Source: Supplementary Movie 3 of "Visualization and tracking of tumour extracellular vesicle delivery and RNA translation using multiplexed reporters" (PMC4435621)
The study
The authors build fluorescent and bioluminescent reporters to label extracellular vesicles (EVs, membrane-bound particles released by cells), and use them to follow EVs in culture and in tumours of living mice.

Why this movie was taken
It is part of a test of whether EVs can be seen in tumour tissue by multiphoton intravital microscopy. Mouse EL4 thymoma cells stably expressing PalmGFP (green; EGFP with a palmitoylation signal that attaches it to cell membranes, so that it can also label membrane vesicles from these cells) were implanted in a dorsal skinfold chamber on a C57BL/6 mouse and imaged 9 days later under anaesthesia. Host cells carry no label. The field is the interface between tumour parenchyma and stroma; a companion movie shows the tumour core. Single panel. Each frame is a maximum intensity projection of 11 planes 4 µm apart (40 µm in total). The clock is in min:s and runs from 00:00 to 30:00. Scale bar 50 µm.

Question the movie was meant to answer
Where is PalmGFP signal found in this region of the tumour, inside and outside the cells, and how does it behave over time?

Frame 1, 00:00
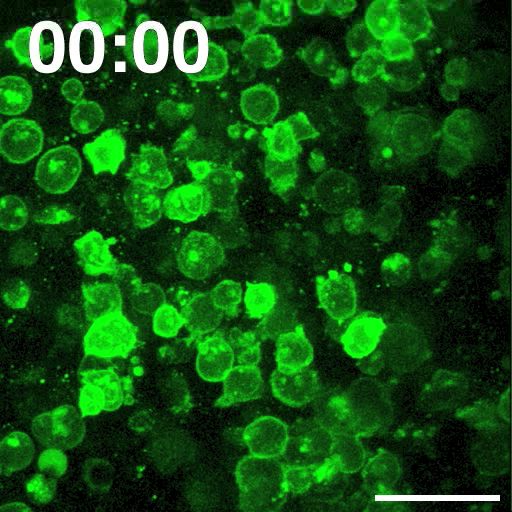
EL4 thymoma cells, a mouse T-lymphoma line, are growing here at the tumour's edge among unlabelled host stroma, and each displays its own membranes through PalmGFP. Palmitoylation is reversible: in other cells, palmitoylated proteins of this kind cycle between the Golgi, where the lipid is added, and the inner face of the plasma membrane. Vesicles that bud from the surface, or are released from endosomes, can therefore carry the reporter out. The experiment asks whether such material can be seen in living tissue, and whether it stays put or moves.

At the start, many tumour cells are round, 15–20 µm across, with a PalmGFP rim at the plasma membrane and a compact internal spot beside a dim nuclear region, probably Golgi and recycling endosomes. Others are angular with short spikes, and one carries rounded blebs, which could mean motility, vesicle shedding or early death. Brightness differs widely between cells, probably reflecting expression level, with depth contributing.

The tumour cells are loosely packed, and the dark gaps must hold matrix, fluid, vessels or host cells. Scattered PalmGFP puncta lie in these gaps. They are candidate EVs, but clustered vesicles, cell fragments, cut-off protrusions or material inside unseen host cells would look similar in a 40 µm projection.

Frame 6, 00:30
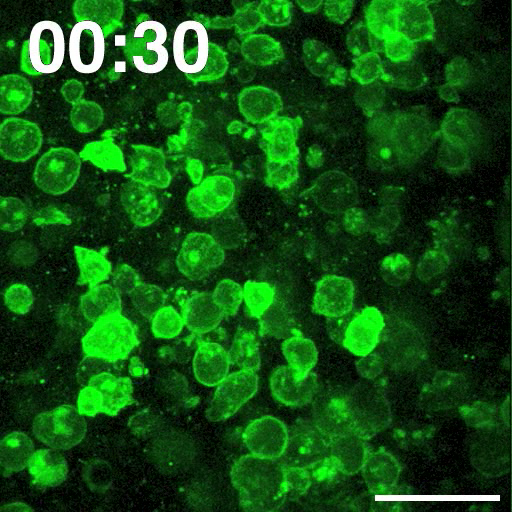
The tumour edge holds two behaviours at once: some EL4 cells reshape within seconds while their round neighbours stay put, so this is not whole-tissue motion. Angular PalmGFP-bright cells flatten, taper or draw out, and one bright cell or overlapping pair shifts about 9 µm, mostly early on. This is probably actomyosin-driven amoeboid motility, which lymphoid cells can sustain at many micrometres per minute.

Outside the cells, two bright micrometre-scale bodies first lay against the cell I described as blebbed, then appeared farther out in two successive steps of roughly 30 µm, and have now left the field. That is too fast and directed for diffusion or ordinary crawling, so fluid flow probably carried them. The cell is now smooth, so those "blebs" may have been shed or only passing bodies, and they look too large to be single small EVs. Other puncta barely move, probably held by matrix or cells.

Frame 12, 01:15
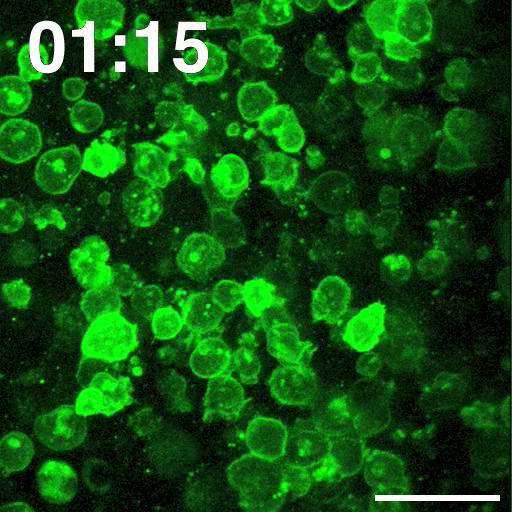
The EL4 cells are switching between round and angular forms, so the two shapes I described look less like fixed classes than states of one active cortex. A small smooth cell at the tumour edge turns spiky, and another round cell grows corners, while two spiky PalmGFP-bright cells become rounder and knobbly. Reversible swings like these fit actin protrusion and cortical contraction better than early death, though they don't exclude it for individual cells.

In the overlapping bright pair, one cell shifts about 8 µm in a single sampling step and then nearly stops, leaving its dimmer partner behind: bursts, not steady crawling. A nearby stack loosens into separate smooth lobes, probably cells sliding past each other. Several round cells still hold position and keep their internal PalmGFP spot.

Outside the cells, several larger bodies and clusters stay in place, consistent with tethering or uptake by unseen host cells. No further long-distance transport is evident, and no vesicle release can be identified.

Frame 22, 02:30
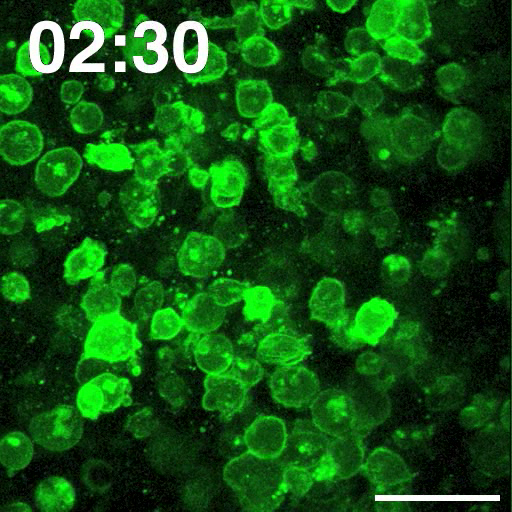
EL4 cells are now turning shape change into polarity. The bright cell that had gone knobbly stretches along one axis: it pushes a tapered front about 4 µm toward its spiky neighbour while its rear stays put, then blunts into a spindle. This probably reflects actin-driven protrusion without full rear release, so it gains length more than ground. Another bright angular cell shifts about 5 µm and rounds up, mostly near the end. The loosened stack has re-formed as a column, its lowest cell drawn out into a ragged tail, probably by crawling along neighbours or unseen matrix.

Several active cells show nested PalmGFP arcs. These may be membrane folds, or one cell caught in different positions as the planes were collected. Many round cells stay in place, which argues against bulk tissue drift.

Outside the cells, most larger bodies remain fixed. A few puncta now lie beside a round cell that keeps its internal spot, but their source is not visible.

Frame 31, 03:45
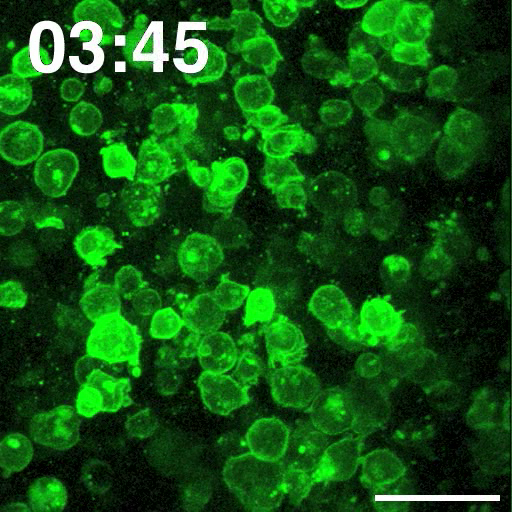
EL4 cells are now completing the locomotion cycle by pulling in their rears. The bright spindle I said gained length more than ground holds its leading end near its spiky neighbour, while its rear draws in about 6 µm, mostly between 02:45 and 03:15, so the cell body moves forward. Rear detachment and myosin contraction probably drive this. Another bright angular cell shifts about 7 µm, mainly in the last sampling step, and puts out a new pointed front. The bright overlapping pair separates further, and the column's lowest cell draws in its ragged tail.

Outside the cells, the few puncta I noted beside a round cell appear to travel together about 35 µm toward the column within roughly 45 s, pause, and are then lost. If they are one group, slow fluid flow or an unlabelled host cell carrying them could explain the shared path better than independent diffusion. Most larger bodies stay put, and no release from a cell is seen.

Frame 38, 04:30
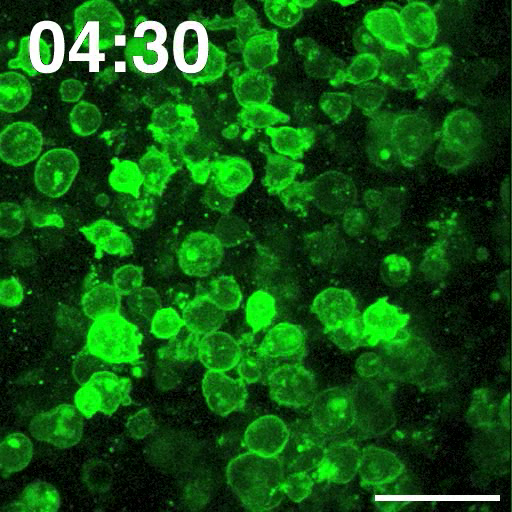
EL4 cells keep moving in individual bursts while their round neighbours, such as the one with the prominent internal spot, stay put. The bright former spindle advances about 7 µm and closes onto its spiky neighbour, first pointing its front, then rounding up with a short knob left at the rear. This suggests another protrusion-contraction cycle. A lower angular cell throws points in several directions without settling on a front. The column's cells turn angular and a gap opens between two of them, so their contacts seem weak and changeable.

The nested PalmGFP arcs vanish from one cell, then appear in the bright pair and are gone within about 15 s. This favours my earlier alternative, a cell moving while the planes are collected, over membrane folds.

Outside the cells, a punctate cluster stays put as the advancing cell moves away, so it is not simply attached to that cell; matrix or an unseen host cell may hold it. Its origin remains unknown, and no release is seen.

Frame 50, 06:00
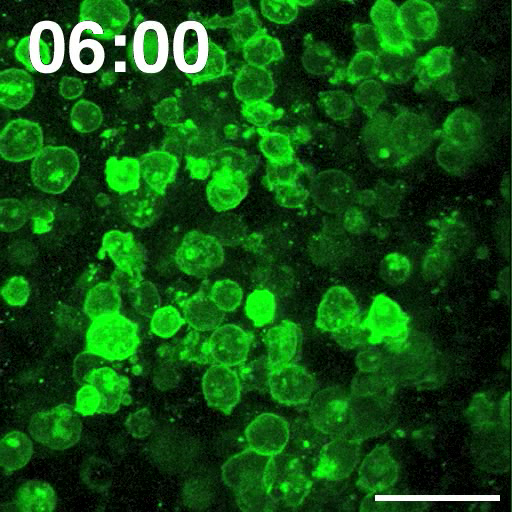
EL4 cells keep reshaping their cortex in place and converting only some of that activity into ground. In the bright pair, the brighter cell makes a small lunge that it takes back, then advances about 6 µm between 05:30 and 05:45 and holds, uncovering a dim cell behind it. Protrusion probably lasts only when new adhesions or confinement let it resist recoil. Nested PalmGFP arcs return in this cell and persist into the last frame, so I dismissed folds and overlapping cells too quickly.

The angular cell that lacked a settled front swings onto a new axis by 04:45 and keeps it, with a knobbly end and a tapered one. The former spindle now barely travels and loses its knob, while its spiky neighbour smooths. The column's gap closes as a pointed cell retracts its tip.

Faint PalmGFP puncta lie where that tip had been. They could be left-behind membrane or older material now exposed. Beside the round cell with the internal spot, a dim PalmGFP streak draws up into a ragged cluster by 05:30, as a thin cell edge or protrusion pulling in would. Most other extracellular clusters stay fixed.

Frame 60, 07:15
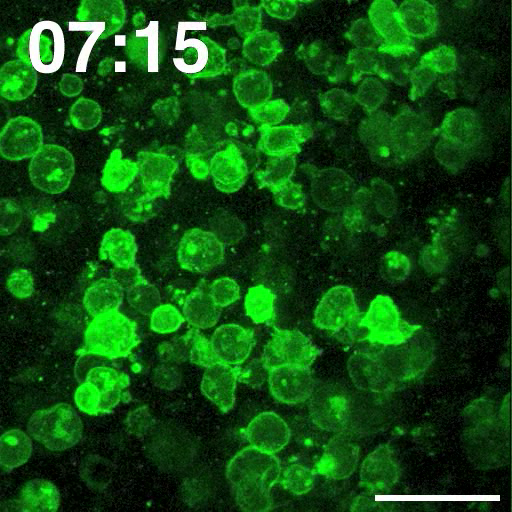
EL4 cells keep repolarising, and ground gained in one burst can be lost in the next. In the bright pair, the brighter cell briefly stretches, then pulls its lower end back about 8 µm, mostly between 06:30 and 07:00, and rounds up over its dim partner. The advance I described as held was therefore only temporary, probably because cortical contraction overcame weak adhesion. Its nested PalmGFP arcs thin out as it compacts, which doesn't separate folds or overlap from movement during plane collection.

The lower angular cell also draws in its taper and becomes compact. The former spindle, by contrast, pushes out a blunt knob on a new side that persists to the end, and a column cell abruptly broadens sideways.

Outside the cells, the ragged PalmGFP cluster near the round cell with the internal spot compacts step by step into a small bright body, shifting only 2–3 µm. A retracting cell fragment or depth change could explain this. In the gap beyond it, one bright body moves about 16 µm between 06:00 and 07:15, too far for tethered material, so an unlabelled host cell or slow flow may carry it. Most other clusters stay put.

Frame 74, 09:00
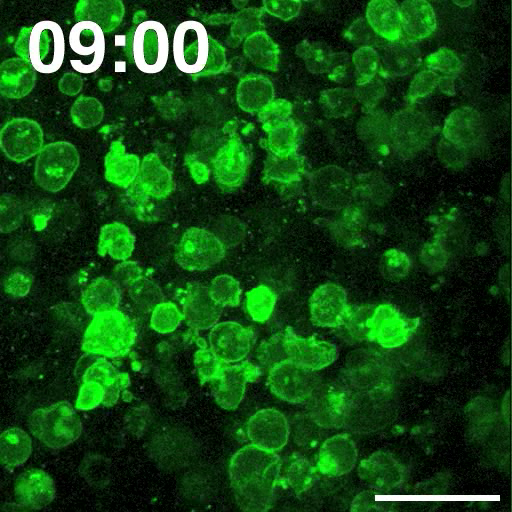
EL4 cells are extending again, and a cell that has mostly churned in place can turn its cortical activity into a directed burst. A spiky cell resting on a round neighbour stays put until about 08:15, then stretches sideways over it by roughly 8 µm by 09:00, its far end becoming smooth and blunt. Dimmer spiky material stays behind, either its rear or a second cell uncovered. Front protrusion with late rear release would explain this.

In the bright pair, the compacted cell re-extends, growing a point from about 08:15, and its nested PalmGFP arcs return as it lengthens. The bright cell's new tip reaches PalmGFP bodies that were already there, so their presence beside it isn't evidence of release.

A spiky cell in the crowded group beyond the round cell with the internal spot draws in and, from about 08:00, carries a hollow PalmGFP-rimmed knob about 4 µm across. Pressure from cortical contraction could inflate such a bleb; growth over tens of seconds is known from other cells (PMC9337749). By 09:00 it sits on the cell by a narrower base. Several dim cells fade together, perhaps from a small depth shift, which limits claims about faint puncta.

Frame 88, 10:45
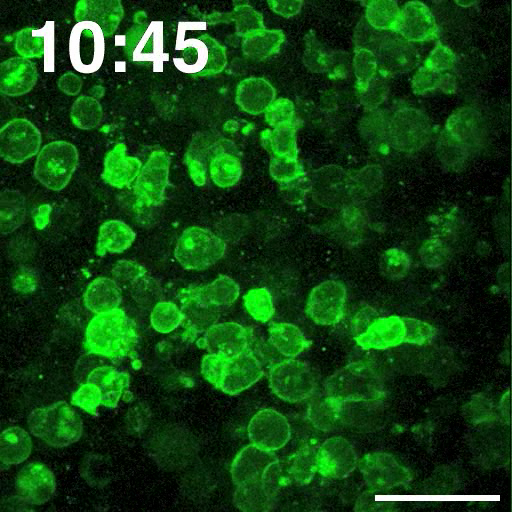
EL4 cells are again pulling back what they extended, so local protrusion still yields little lasting travel. The spiky cell that stretched over its round neighbour heaps up into a triangle by about 09:45, then draws in its far end by roughly 10 µm and separates into a compact cell with one small point. Its extension was probably undone by cortical contraction against weak adhesion.

In the bright pair, the brighter cell swings its tip, then withdraws it and becomes a smooth sphere by 10:30. Its nested PalmGFP arcs disappear as it rounds, and the bodies its tip had reached remain behind, strengthening the case that they are separate. A third bright cell elongates instead, uncovering a dimmer rimmed partner.

The hollow PalmGFP knob in the crowded group parts from the cell that carried it. A short neck is visible at about 09:15, and by 10:30 a dark gap separates a 4 µm ring, still in place, from the cell. This looks like a bleb pinching off, although a thin tether or overlap in depth isn't excluded. It is far larger than a single small EV. Under the narrowing column, ragged PalmGFP material also becomes clearer, perhaps from an uncovered dim cell.

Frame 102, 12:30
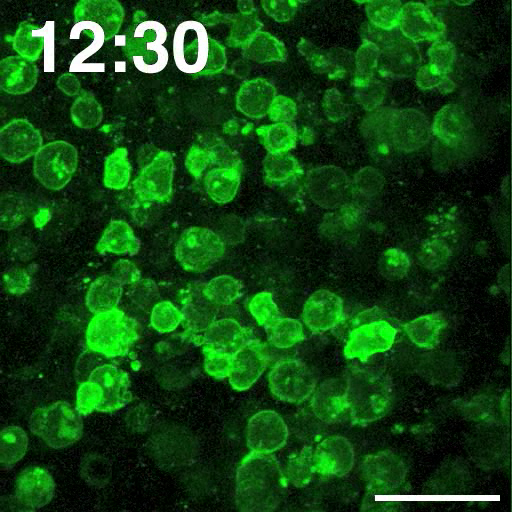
EL4 cells are separating from partners they had been overlapping or touching, which again suggests weak, changeable contacts. The third bright cell shifts about 5 µm away from its dimmer rimmed partner and becomes broad with a serrated edge. A gap opens after about 12:00, leaving the partner as a whole cell with a point toward it, so that overlap was two cells rather than one folded membrane. The former spindle loses its knob and narrows away from its spiky neighbour, and the column, drawn out around 11:45, resolves into three rounded cells.

In the bright pair, the spherical cell becomes angular again by 11:30, then rounds up about 6 µm farther on, with a bright trailing cap. Here a protrusion-contraction cycle has yielded some net travel. Nested PalmGFP arcs reappear around 12:00, during this shift, so motion during plane collection may contribute.

Outside the cells, the bodies beside the column and the outlying punctate cluster stay put while cells move, consistent with independent anchoring or retention by unseen host cells. No release is resolved.

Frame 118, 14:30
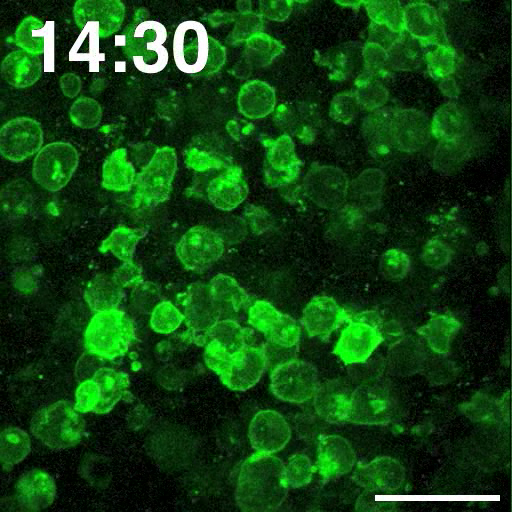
EL4 cells are contracting and re-spreading, so contacts loosen in some places and close in others. The third bright cell compacts into a spiky polygon, drifting about 5 µm from its former partner, which becomes star-shaped and moves off the other way, mostly near the end; separate cortical activity probably drives each. The column's middle and lower cells turn angular and crowd into one mass by 14:30. Its top cell dwindles to a small bright remnant, so it may have moved out of the imaged depth or collapsed. In the bright pair, reshaping yields only about 3 µm of travel.

Below the pair, a thin PalmGFP streak broadens into a dim, spiky cell-like patch by 13:30. It was probably the edge of a cell entering the imaged depth, a warning that extracellular-looking signal can be cellular.

A compact body below another round cell shrinks from about 13:15, and at about 14:00 a second body appears 6–8 µm away while a remnant of the first is still visible. By the end only the second remains. Material passing between sites, possibly within an unseen host cell, or two bodies crossing the imaged depth could explain this. The bodies beside the column stay fixed.

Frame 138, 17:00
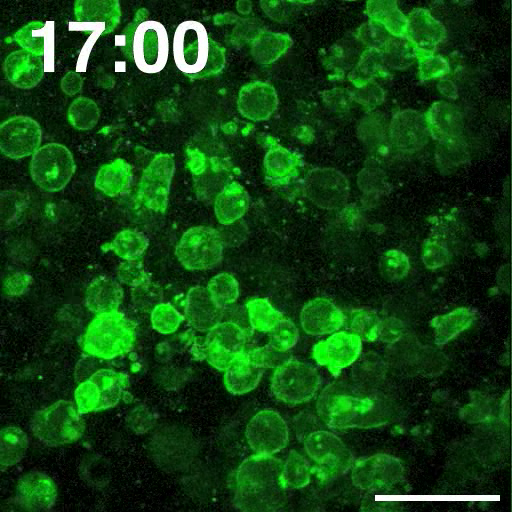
EL4 cells are moving in short bursts, while PalmGFP-labelled material crosses the space between them. Two or three puncta, staying within a few micrometres of each other, set out beside the round cell with the internal spot at 14:30 and travel about 40 µm through the gap by 17:00, pausing and turning on the way. Independent vesicles would drift apart, so one unlabelled motile host cell that has taken them up, or carries them on its surface, probably explains the shared path; about 16 µm/min would suit a leukocyte.

In the bright pair, the brighter cell rounds up, jumps about 5 µm between 15:30 and 15:45 and nearly stops, exposing its dim, spiky partner. A row of PalmGFP beads remains along the partner's upper edge. These could be membrane left by rear detachment, or the partner's own blebs; they are micrometre-scale, so not single small EVs.

The third bright cell creeps steadily for roughly 7 µm, becoming knobbly, while its star-shaped former partner becomes a spindle by 17:00. The dim patch below the bright pair fades away by 16:15, supporting a cell passing through the imaged depth.

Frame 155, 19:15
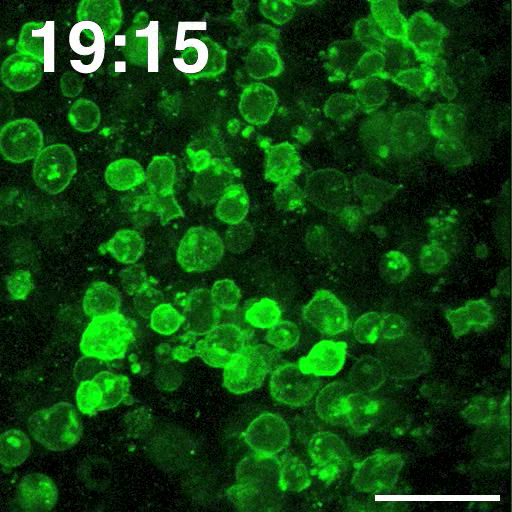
EL4 cells can make lasting travel as well as reversible bursts. The third bright cell slides about 10 µm to lie against a round neighbour, losing its knobs by 18:45 and tapering at one end by 19:15, probably through repeated protrusion and rear contraction. Its former partner stays spiky and moves the other way.

The former spindle and its once spiky neighbour come back together. The spindle, with nested PalmGFP arcs at about 18:00 and 18:30, shifts about 5 µm and is a smooth oval touching its neighbour by 19:15. The neighbour develops a waist from about 18:15, with a rounded body on one side and a spiky foot on the other. A cell squeezing through an unseen gap could make this shape, as could two cells sliding apart. The two crowded column cells part from 17:45, then overlap again by 19:15, above a dimmer third cell.

Outside the cells, a bright PalmGFP body beside a large rounded cell at 17:00 moves about 20 µm away, appears as several puncta around 18:15, and is compact again by 18:45. Transport by an unlabelled motile cell would fit; its source isn't resolved. The bodies near the column stay put.

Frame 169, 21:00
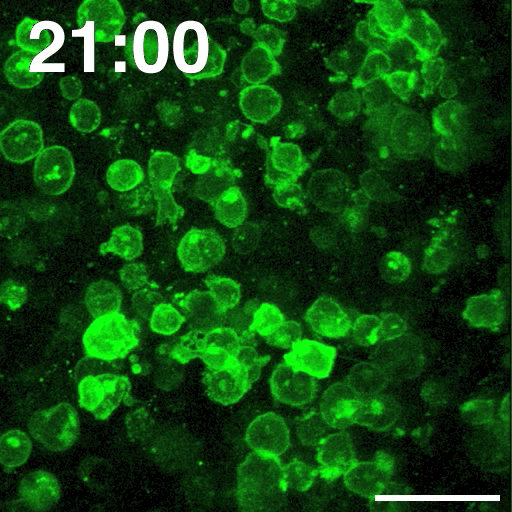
EL4 cells at the tumour edge are combining travel with close contact, while one cell group shows PalmGFP membrane in a new form. Beside it, the third bright cell, now angular, creeps about 6 µm over a round neighbour, leading with a point and turning blocky by 20:45. A second bright cell stays round until 20:30, then shifts about 4 µm onto a dimmer neighbour and turns knobbly. Protrusion and cortical contraction probably drive both.

Within the group, a lumpy flank becomes a lacy set of micrometre-scale PalmGFP loops, clear from 20:15 and lasting to the end. The 4 µm ring that parted from a cell around 10:00 is still close to where it was left, among these loops, so not all of them are new. The others could be blebs, vacuoles or stretched membrane left by sliding cells, and seem continuous with cells.

The waisted cell lengthens as one hourglass, favouring a single squeezing cell over two sliding apart. The upper column mass again shows nested outlines. The beads and lump beside the dim partner, and the bodies near the column, largely stay put, consistent with tethering.

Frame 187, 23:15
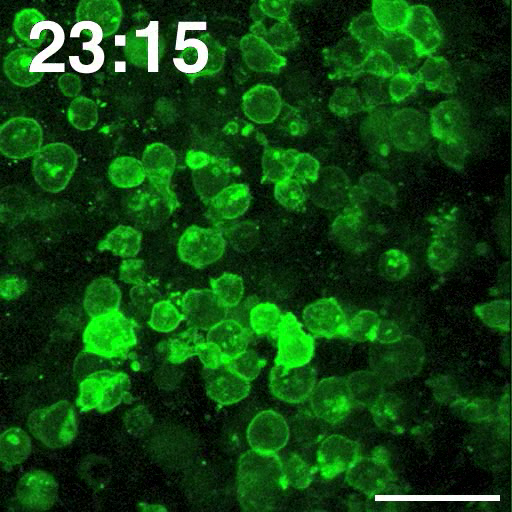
EL4 cells are sliding off one another, which helps settle what some nested PalmGFP outlines were. The upper column cell splits into two lobes from about 22:30 and then into two rimmed cells side by side by 23:15, so this pattern was probably two overlapping cells, rather than folds.

The bright angular cell that had crept over a round neighbour pushes a point toward the second bright cell from 21:45. Its body then narrows behind that front, giving roughly 9 µm of travel and uncovering the neighbour, as expected if protrusion is followed by actomyosin rear contraction. The hourglass cell's spiky foot thins into a tail as its rounded end shifts about 4 µm the other way, so the foot is probably now a trailing rear.

The PalmGFP loops persist until about 23:00, then compact into a ragged lump beside newly distinct cells. The beads on the dim partner dwindle to a few, with no outward transport evident; bleb retraction or depth change could explain this. Bodies near the column stay put.

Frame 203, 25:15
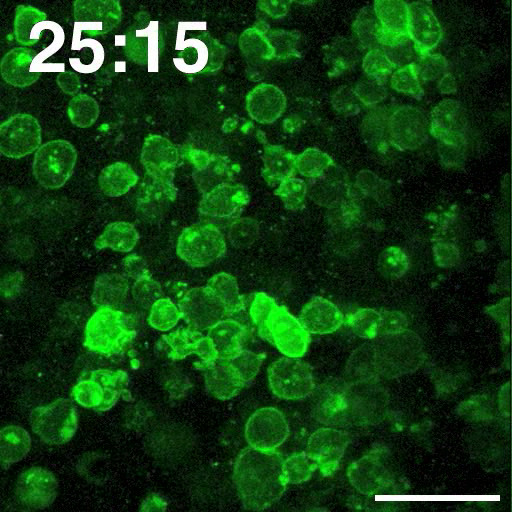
EL4 cells are separating from touching partners again, while the lacy membrane I described as compacting re-forms. The bright angular cell draws its lower end in about 5 µm, freeing its round neighbour, which stays put. It becomes a smooth oval, losing its last spikes after about 25:00, while the bright cell alongside stretches away from the contact. Cortical contraction and renewed protrusion probably drive these changes. The former spindle holds beside the hourglass cell until about 25:00, then shifts about 4 µm off and forms a point facing it, perhaps a trailing rear. The two former upper column cells also draw apart, supporting overlap over folds.

A close group of two or three PalmGFP puncta appears beside a round cell by about 23:30 and crosses about 40 µm of open space by 25:15, staying together. As with the group seen earlier, one unlabelled motile host cell carrying them probably explains the shared path better than independent diffusion.

PalmGFP loops on the ragged lump become distinct again by 25:15, as cell-attached blebs or ruffles could, although movement in depth may contribute. The bodies near the column and the outlying clusters mostly stay fixed.

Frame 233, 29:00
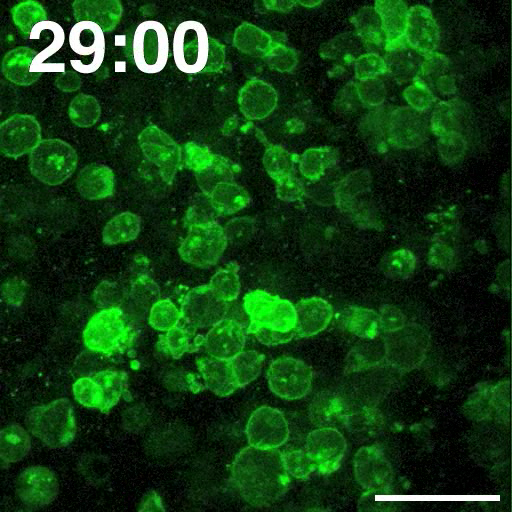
EL4 cells are converting asymmetric shapes into travel in separate bursts. The former spindle loses its point by 26:00 while moving away from the hourglass cell, pauses as a squared form, then advances again after 27:45, about 9 µm in all, toward a round cell with a bright internal PalmGFP cluster. Moving opposite to its point supports the trailing-rear reading. A small tailed cell nearby, the former lower angular cell, holds its taper until 28:30, then draws it in and becomes a smooth oval.

The bright angular cell, lately a smooth oval, pulls its lower end in by about 10 µm, nearly half of that after 28:30. It heaps onto the bright cell alongside and uncovers a dimmer rimmed cell, probably through renewed cortical contraction.

The PalmGFP loops gather into a small rimmed cell with ragged edges, clearest from 28:30, which strengthens the case that most of them were blebs or ruffles on a cell. The ring beside it is at about the place where it was left around 10:00, so it behaves as a separate, settled body or one held by matrix or a neighbour. Bodies near the column and the outlying cluster stay put.

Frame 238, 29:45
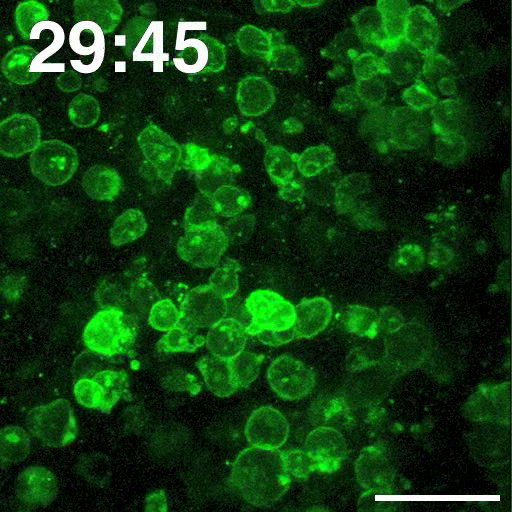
EL4 cells are rounding up after their last bursts, and some of the ground they gained is given back. The former spindle shifts about 2 µm back from the round cell with the internal PalmGFP cluster, then holds as a smoother disc, probably through cortical recoil. The formerly tailed oval cell moves about 3 µm, mostly after 29:30, and narrows again at its lower end. A small cell with bright internal PalmGFP closes about 4 µm on a dim neighbour, mostly in one early step. The heaped bright angular cell loses its ragged crown and forms a smooth mass over its partner, keeping a short spike that may be a retracting rear.

The small rimmed cell flattens, but the 4 µm PalmGFP ring beside it keeps its shape and place. That independence from the cell's reshaping fits a settled body better than an active bleb, although a thin connection isn't excluded. The bodies near the column and the outlying cluster stay put beside these moving cells, still favouring retention by matrix or unseen host cells. No new release is resolved.

